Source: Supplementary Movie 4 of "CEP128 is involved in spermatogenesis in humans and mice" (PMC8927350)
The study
The authors found a missense variant of CEP128 (p.R222Q) in two brothers being investigated for infertility. They used CRISPR-Cas9 to make knock-in (KI) mice carrying the orthologous variant, and also Cep128 knock-out (KO) mice, and examined sperm production and sperm quality.

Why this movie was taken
It is one of four matching recordings of mouse epididymal sperm: wild type, homozygous KO, homozygous KI and, here, heterozygous KI (one variant copy, one normal copy). Sperm were loaded onto a chamber slide and recorded under a phase-contrast microscope. There is no fluorescent marker; cells and other particles appear bright on a dark grey background. It is a single panel, 720 by 720 pixels, 152 frames. No clock or scale bar is visible in the first and last frames, and the frame interval, real duration and magnification are not stated. The paper says three heterozygous KI mice were examined.

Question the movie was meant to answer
What are the number and movement of sperm from mice carrying a single copy of the variant?

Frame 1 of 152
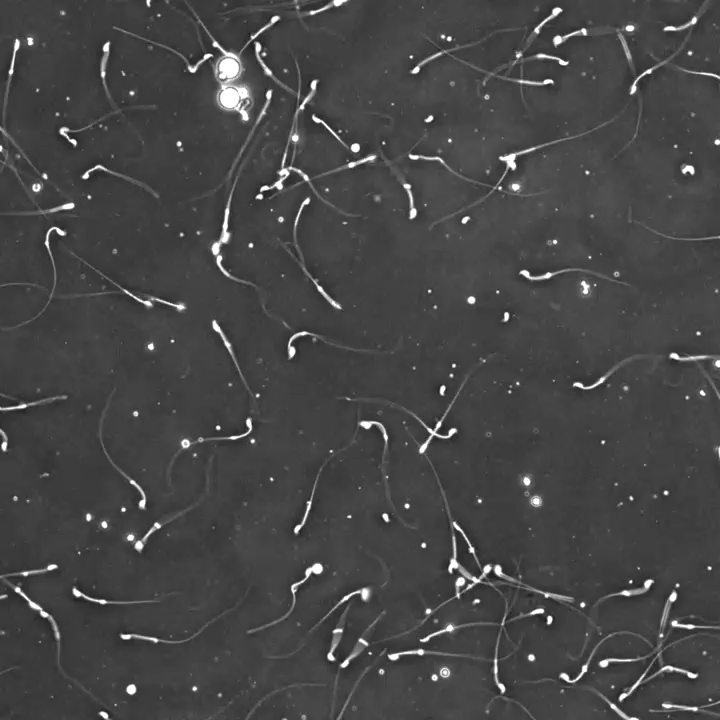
These are mature mouse sperm released from the epididymis of a male carrying one R222Q and one normal copy of Cep128. Each cell pairs a compact, hooked head carrying the DNA with a long flagellum: a mitochondria-rich midpiece, then a thinner principal piece. In sperm generally, dynein motors slide the microtubule doublets of the axoneme against one another, and this sliding becomes the bending waves that propel the cell. CEP128 is known from other work as a subdistal-appendage protein of the mother centriole, the structure from which a spermatid builds its axoneme. A defect would therefore probably arise during sperm formation and appear here as few, misshapen or poorly moving cells. The test is whether one normal copy is enough.

Sperm are plentiful, with several dozen in the field, and most have a head joined to a long tail. Their flagella are caught in varied arcs and S-bends, and some are smeared or doubled, which suggests beating, though frame blending could exaggerate it. Many carry a bright bead partway along the tail, probably a retained cytoplasmic droplet. A few sharply bent necks and small tailless hooked bodies, probably detached heads, indicate some abnormal or damaged cells. Swimming itself cannot be judged from one frame.

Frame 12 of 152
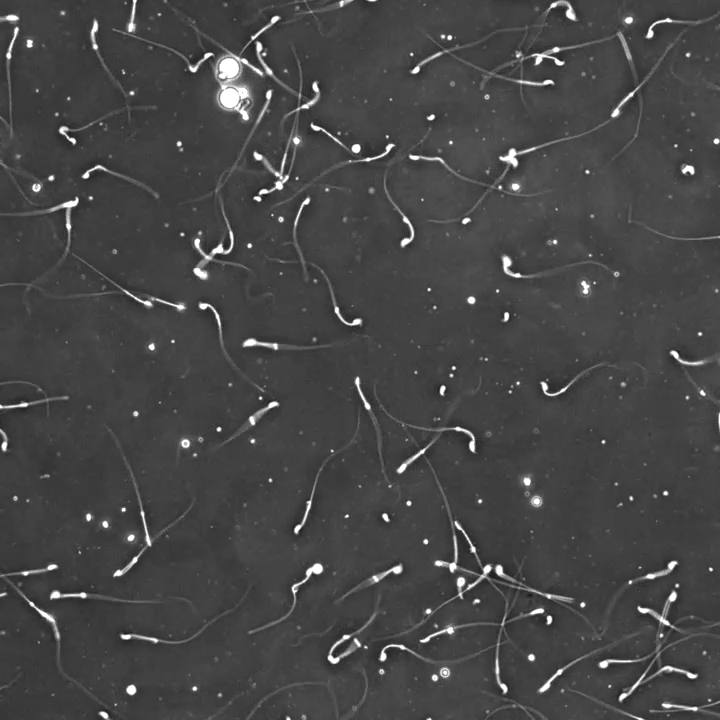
Many of these sperm are swimming, so a male with one normal copy of Cep128 can build working flagella, at least in these cells. Each sperm is haploid, so about half should carry only the variant; but mammalian spermatids generally share transcripts through cytoplasmic bridges (PMC1201170), so both copies could have served every cell. Near the middle of the field, one cell bends its neck and midpiece to one side, straightens and then bends to the other, its head advancing by about a third of a cell length. Others make similar headway while their tails pass through arcs and S-shapes. This supports the earlier reading of the smeared tails as beating. Known axonemal mechanics would explain it: dynein-driven sliding alternates between sides of the axoneme, and the resulting bends push against the fluid.

Motility is mixed. Several full-length sperm, including the sharply bent-necked ones, hold the same shape and place throughout; they could be dead, stuck to the glass or defective. The small hooked bodies also stay put, as expected of heads without tails. Without the wild-type recording, this immotile share cannot be blamed on the variant.

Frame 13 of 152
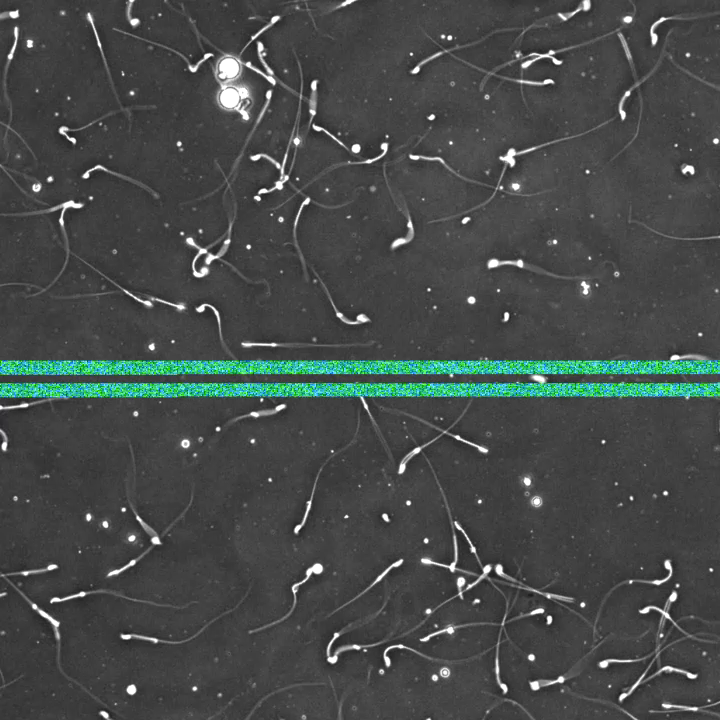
The motile sperm are in mid-beat: between these two frames their midpieces swing through large bends while their heads shift only a small fraction of a cell length. On the right, one cell's neck and midpiece go from sharply curved to nearly straight as its head edges forward; another, just below centre, also straightens. In the upper-left tangle, one midpiece curls into a tight hook. Changes this large within one frame probably reflect dynein activity switching between sides of the axoneme, but the sampling is too coarse to give a beat frequency. One sperm's flat head turns from broad to narrow, probably because the cell is rolling about its long axis.

Sharply bent-necked cells and several straighter ones keep their shape and place, strengthening the earlier picture of mixed motility. The noisy band is an image fault that hides cells across the middle, so their absence there is not a loss of sperm.

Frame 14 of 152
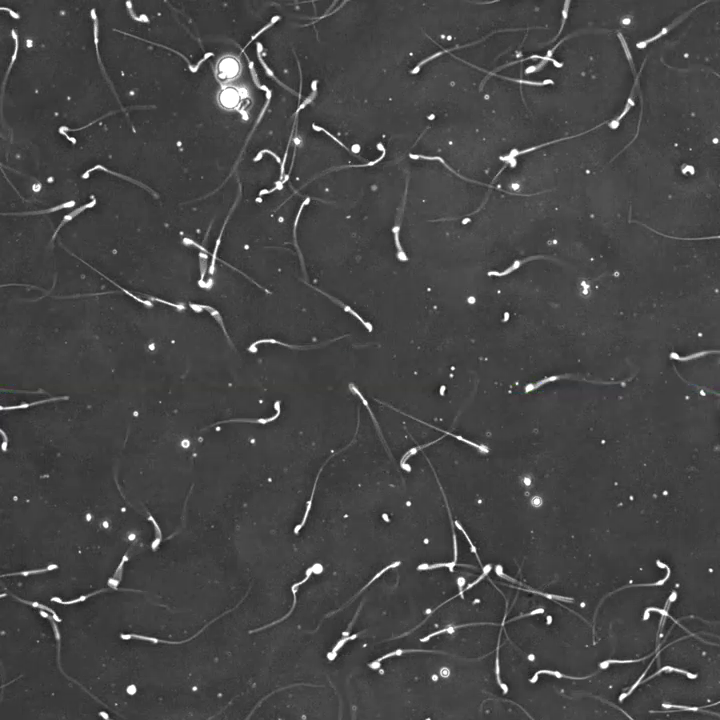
The beating sperm have moved to a different phase of their flagellar cycle, each on its own timing. In the tangle on the left, the midpiece that was curled into a tight hook has reopened to nearly straight, so that curl was a passing bend and not a fixed deformity. Other cells below the tangle and in the upper centre also straighten, while one just above the middle goes from straight to curved at the neck. Bends forming in some cells as they relax in others fit each axoneme switching its own dynein activity.

Some midpieces smear into a fan that narrows at the head, probably because the midpiece sweeps about a comparatively still head while the image is captured. Over this one step, bends change far more than heads advance.

The bent-necked cells and several straight ones again stay fixed. With the noise gone, sperm are visible across the middle, including one with an arched, working tail.

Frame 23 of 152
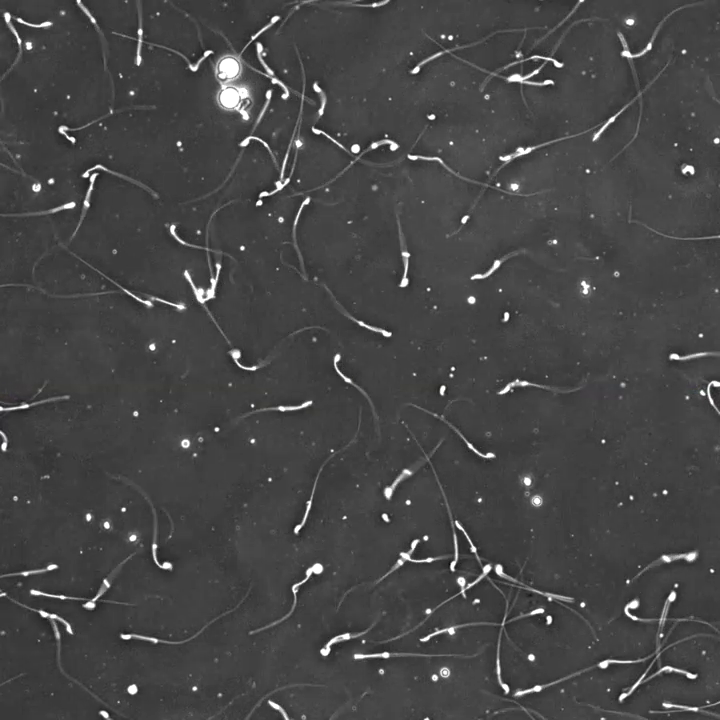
Repeated bend reversals are now adding up to forward swimming in many of these heterozygous sperm. The sperm below the left tangle carries its head and midpiece curved to one side, passes through straight, and ends bent sharply the other way. Near the centre, another swings its hooked neck back and forth while its head advances by about a quarter of a cell length. Several cells make similar or smaller gains, always head first, and a few others swim in from the edges.

Each beat is costly in distance: the midpiece sweeps widely, but the recovery stroke probably cancels much of the push, as expected where viscosity dominates. Drift is an unlikely explanation, because cells advance in different directions while debris and immotile neighbours stay put.

The immotile sperm, both bent-necked and gently curved, still show no beat, so they are not merely pausing between strokes. Motility remains mixed, but one normal Cep128 copy evidently supports sustained beating in many cells.

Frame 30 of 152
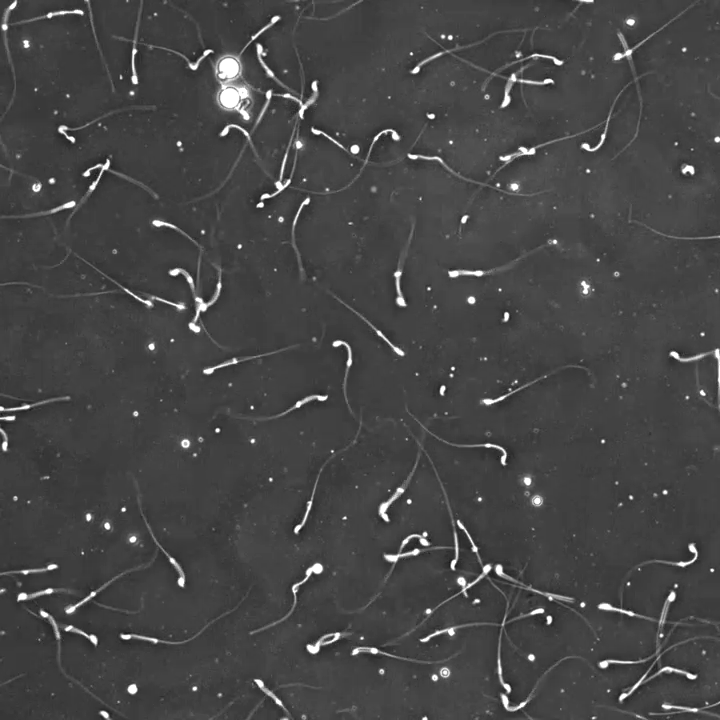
Individual heterozygous sperm now complete a recognisable beat. The cell near the centre curls its head end to one side, passes through straight, hooks to the opposite side and ends almost straight, its head only about a tenth of a cell length further on when the straight shapes are compared. At the opposite hook, its principal piece curves the other way from its midpiece, as expected if each new bend travels tailward while the next forms behind the head. Known axonemal mechanics would explain this as dynein activity alternating between sides, though fast beats could be missed at this sampling.

Progress differs between beating cells. The sperm to its left reverses its bend and gains about a quarter of a cell length, while neighbours that reshape their necks and tails just as strongly cover only about a tenth to a sixth. Those slower cells are still moving, so they are not held in place; their beats are probably less efficient, or part of each stroke pushes the head back again. Their axonemes work, so poor progress alone need not mean a failed motor.

The immotile sperm, including the gently arched cell between them, remain fixed.

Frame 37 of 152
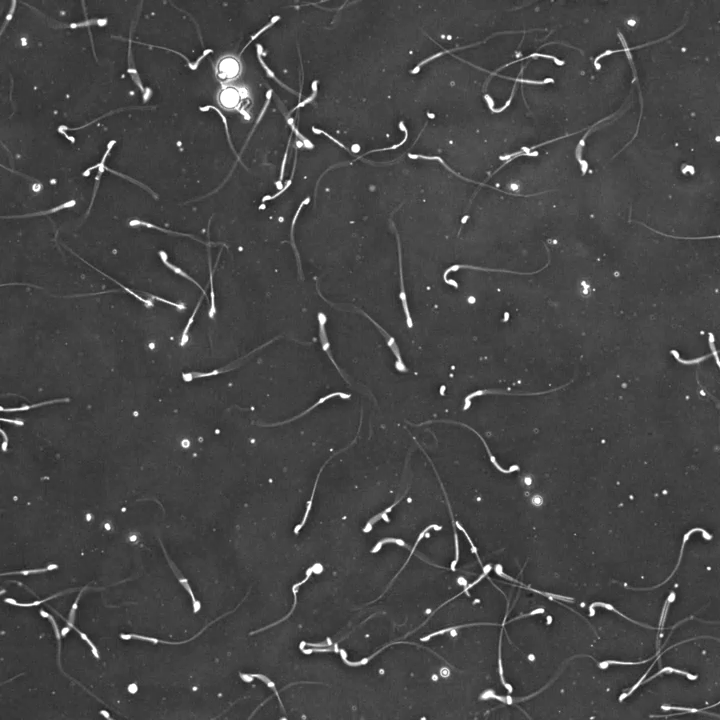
The most informative sperm here is the straight one just above the centre. It stays almost rigid for about the first half of the interval, then throws its tail into a deep S, hooks its neck and partly relaxes, its head gaining only about a tenth of a cell length. Its axoneme clearly works; dynein activity probably rose from a low level, although a beat partly out of the focal plane could look similar. So short a lull differs from the state of the immotile cells, which have shown no bend in any frame so far.

The two swimmers below it reverse their bends again, each gaining roughly a fifth of a cell length, and the left tangle loosens as its members head different ways. To the right of centre, another cell hooks repeatedly to the same side; its head swings back at each hook, but matching shapes about four frames apart show roughly a tenth of a cell length gained, so it is swimming slowly and is not tethered.

The bent-necked sperm and several straight or gently arched ones remain unchanged, so motility is still mixed.

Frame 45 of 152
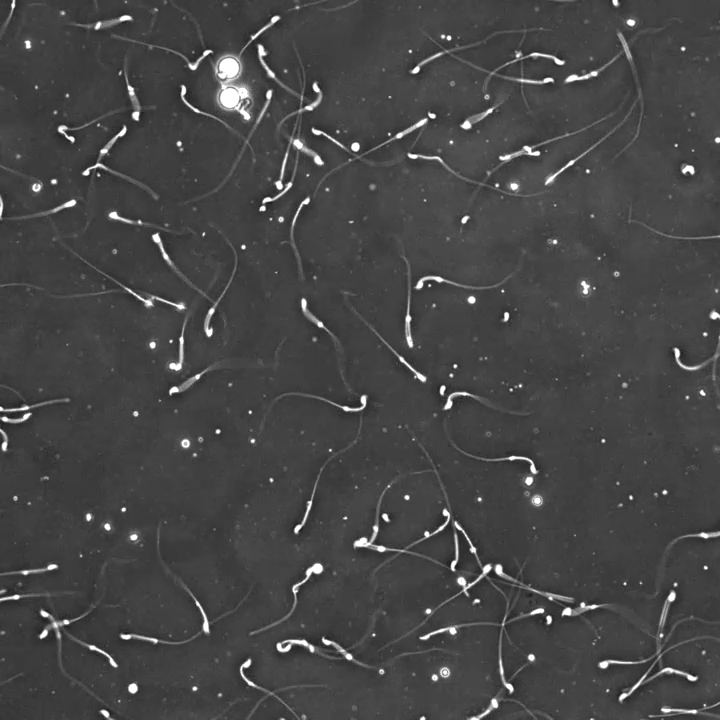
The sperm just above the centre keeps turning its beating into progress. It bends to one side, blurs into a broad sweep, curls the other way and straightens with its head about one-sixth of a cell length ahead. The cell to its right hooks again and again to the same side about every four to five frames, straightening through a blurred sweep between hooks, and still gains roughly a fifth of a length. A beat that bends the midpiece mostly one way can therefore propel the cell, although opposite bends may fall between frames.

Such sustained beating must keep consuming ATP at the dyneins; in mouse sperm generally, glycolysis along the principal piece and midpiece mitochondria supply it. The two central swimmers keep going, and the left tangle spreads as its members advance in different directions, so self-propulsion rather than flow is separating them. Below the centre, two swimmers have met and now beat with their heads in contact.

The bent-necked sperm, the small arched cell and the long one below centre still have not moved, so an immotile fraction persists beside active swimmers from the same male.

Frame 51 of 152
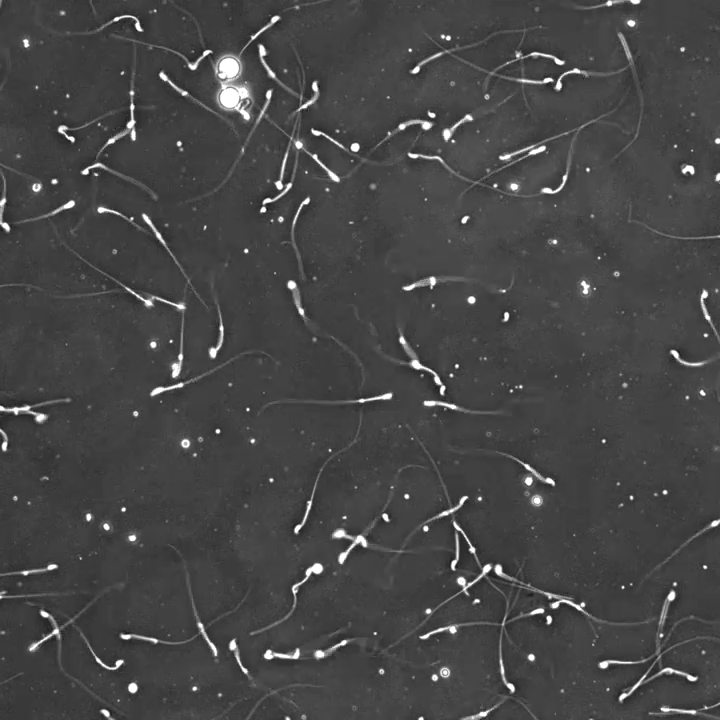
The beat now shows a rhythm in several of these heterozygous sperm. The central swimmer hooks its head end, opens to straight, hooks to the same side again and reopens, repeating its shape about every four frames. The cell to its right follows a similar cycle, and so does one below. Such repetition fits an axoneme in which dynein activity keeps alternating between sides, although a faster beat sampled too slowly could look the same.

Comparing matching shapes, the central cell gains about a tenth of its length per apparent cycle. The larger advance from hooked to straight is mostly its head swinging back into line, so some small gains I gave earlier probably mixed this swing with true progress.

Below the centre, the two sperm whose heads had met stay together through this interval, touching, crossing and touching again as both beat. They are probably loosely stuck; mouse sperm are known to attach reversibly to one another (PMC4354980). The long immotile sperm stays fixed while the central swimmer passes across its tail, so it is probably adhered to the glass.

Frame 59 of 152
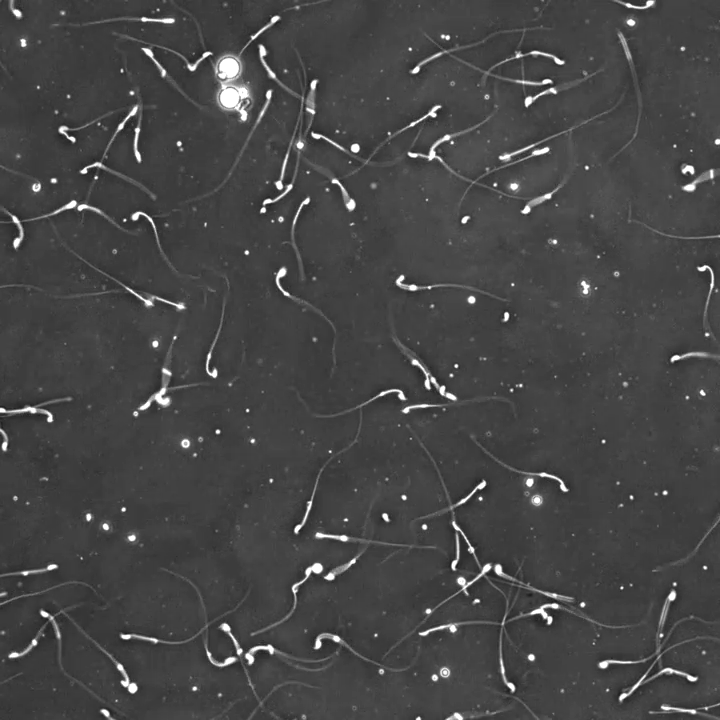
The two sperm that met below the centre are parting, so their contact was a collision or loose sticking, not lasting attachment. Their midpieces keep crossing as both beat, then one neck swings away and their heads separate and point along different courses, with only the tails still crossing. Each flagellum evidently generates enough force to carry its own cell clear. A similar meeting begins at the left, where two beating sperm now cross near their heads; at this density such encounters are expected by chance.

Elsewhere, progress continues: two sperm in the upper left and one right of centre each gain roughly a fifth to a quarter of a cell length, in different directions. The central swimmer keeps cycling between hooked and straighter shapes, but its hooks recur every three to four frames, so the four-frame rhythm I gave was too exact.

The bent-necked sperm beside the parting pair and the long immotile one remain fixed, even with active neighbours stirring the fluid, which fits adhesion to the glass.

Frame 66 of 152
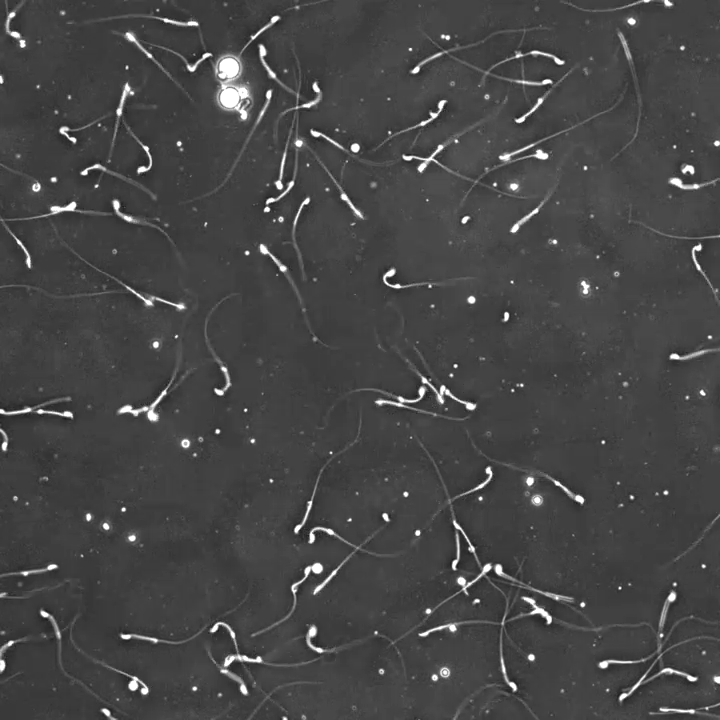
Two neighbouring heterozygous sperm near the centre now show that the visible beat differs between cells. The left one hooks to one side, opens and stays nearly straight for a couple of frames, then hooks to the opposite side and reopens; comparing straight shapes, its head gains about one-seventh of a cell length. Its right-hand neighbour hooks deeply to the same side twice, with only a brief, blurred sweep the other way between, and gains closer to one-tenth. Dynein activity may be less evenly shared between the two sides of that axoneme, wasting thrust, although coarse sampling could miss deeper opposite bends. In mouse sperm generally, calcium can bias the beat this way, and rolling about the long axis changes which side a bend appears on (PMC4354980).

Just below, four motile sperm converge: one swims left while the others press rightward past it, with their midpieces crossing. Opposed movement in so small a space confirms self-propulsion. The crossing pair at the left is still in contact but moving on, with both heads displaced.

The bent-necked and small arched sperm remain fixed, so motility is still mixed.

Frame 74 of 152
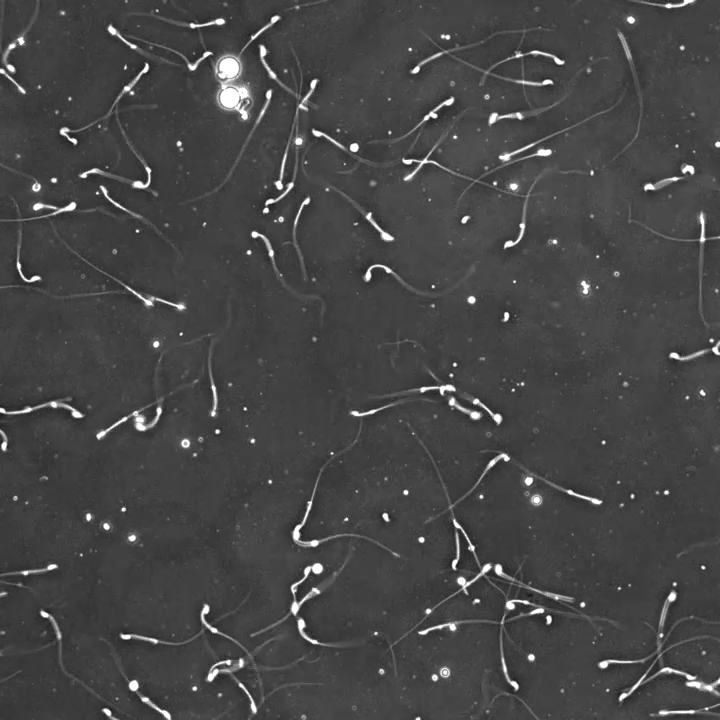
The central heterozygous sperm shows that these cells move only while they bend. After opening from a hook, it stays nearly straight for several frames and its head barely advances; it then hooks to the opposite side. In viscous fluid a sperm cannot coast, so progress probably stalls whenever dynein-driven bending slows, though a beat out of focus could be missed.

Its upper neighbour hooks twice to the same side about four frames apart, yet gains about a quarter of a cell length. The left neighbour alternates sides and gains roughly a fifth. This weakens my suggestion that one-sided hooking wastes thrust: bends on the other side may be missed, or travelling tail waves may supply the push.

The crowded group below is separating as its members continue left and right, and the left pair's heads have parted. Another swimmer runs into the long immotile sperm without shifting its head, strengthening the case for adhesion. Motility remains mixed.

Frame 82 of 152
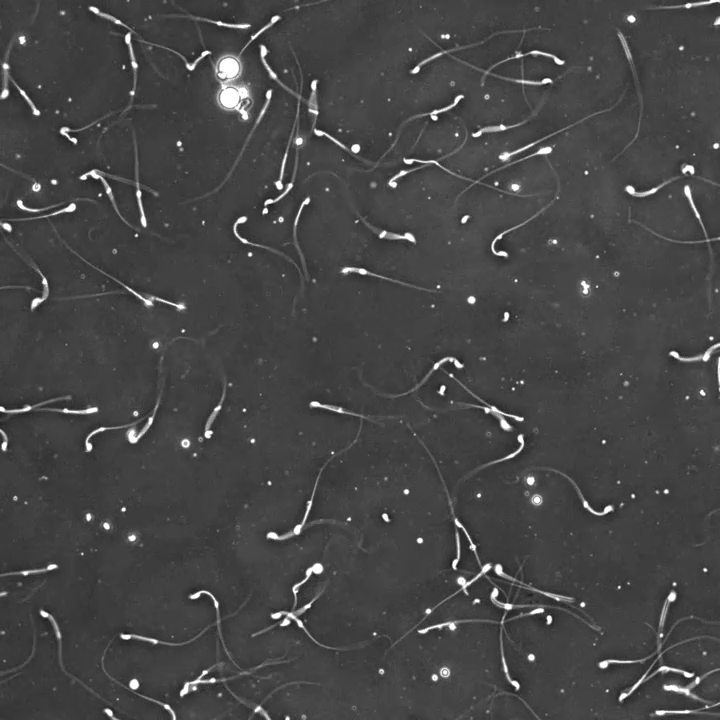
These heterozygous sperm gain ground by completing bends, and their flagella push hard enough to carry them past fixed neighbours. Near the middle, a left-heading cell hooks its neck, arches and straightens again. Comparing its two nearly straight shapes, its head has advanced by about a third of a cell length. The sperm that ran into the long immotile one hooks twice and slips across it, gaining roughly a fifth of a length, while the obstacle's head and droplet stay in place. That is strong support for adhesion. To the right, a swimmer also clears a small hooked body without displacing it.

The central swimmer again opens from its hook, stays nearly straight and almost stops advancing, as expected when bending slows and thrust cannot be stored as momentum. Two sperm beside the bent-necked cell advance together but keep their heads crossed, probably a passing contact. The bent-necked cell remains fixed, so motility is still mixed.

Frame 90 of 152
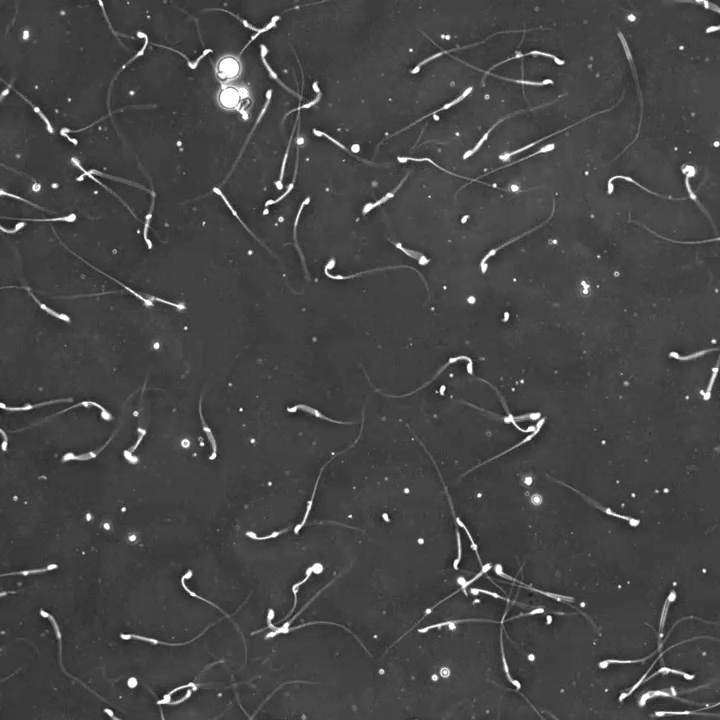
These heterozygous sperm keep converting repeated bends into progress at much the same pace as before, so their dyneins are evidently still well supplied with ATP. Above the centre, one sperm hooks, reopens, hooks and straightens again as it heads away past a fixed neighbour; matching straighter shapes three to four frames apart show about a seventh of a cell length gained each time. The sperm below it, heading the opposite way, gains about a quarter overall.

The right-heading swimmer below the centre hooks deeply to the same side twice, four frames apart, for less than a tenth of a length. Stride therefore probably varies with how each axoneme distributes its bends, though faster beats could be missed. Ahead of it, three motile sperm now cross at their heads, probably another chance meeting.

The sperm that slipped across the long immotile cell pulls further away, leaving that cell's head in place. The bent-necked sperm is also unmoved, and the pair beside it remains crossed while beating, with little net advance. Motility stays mixed.

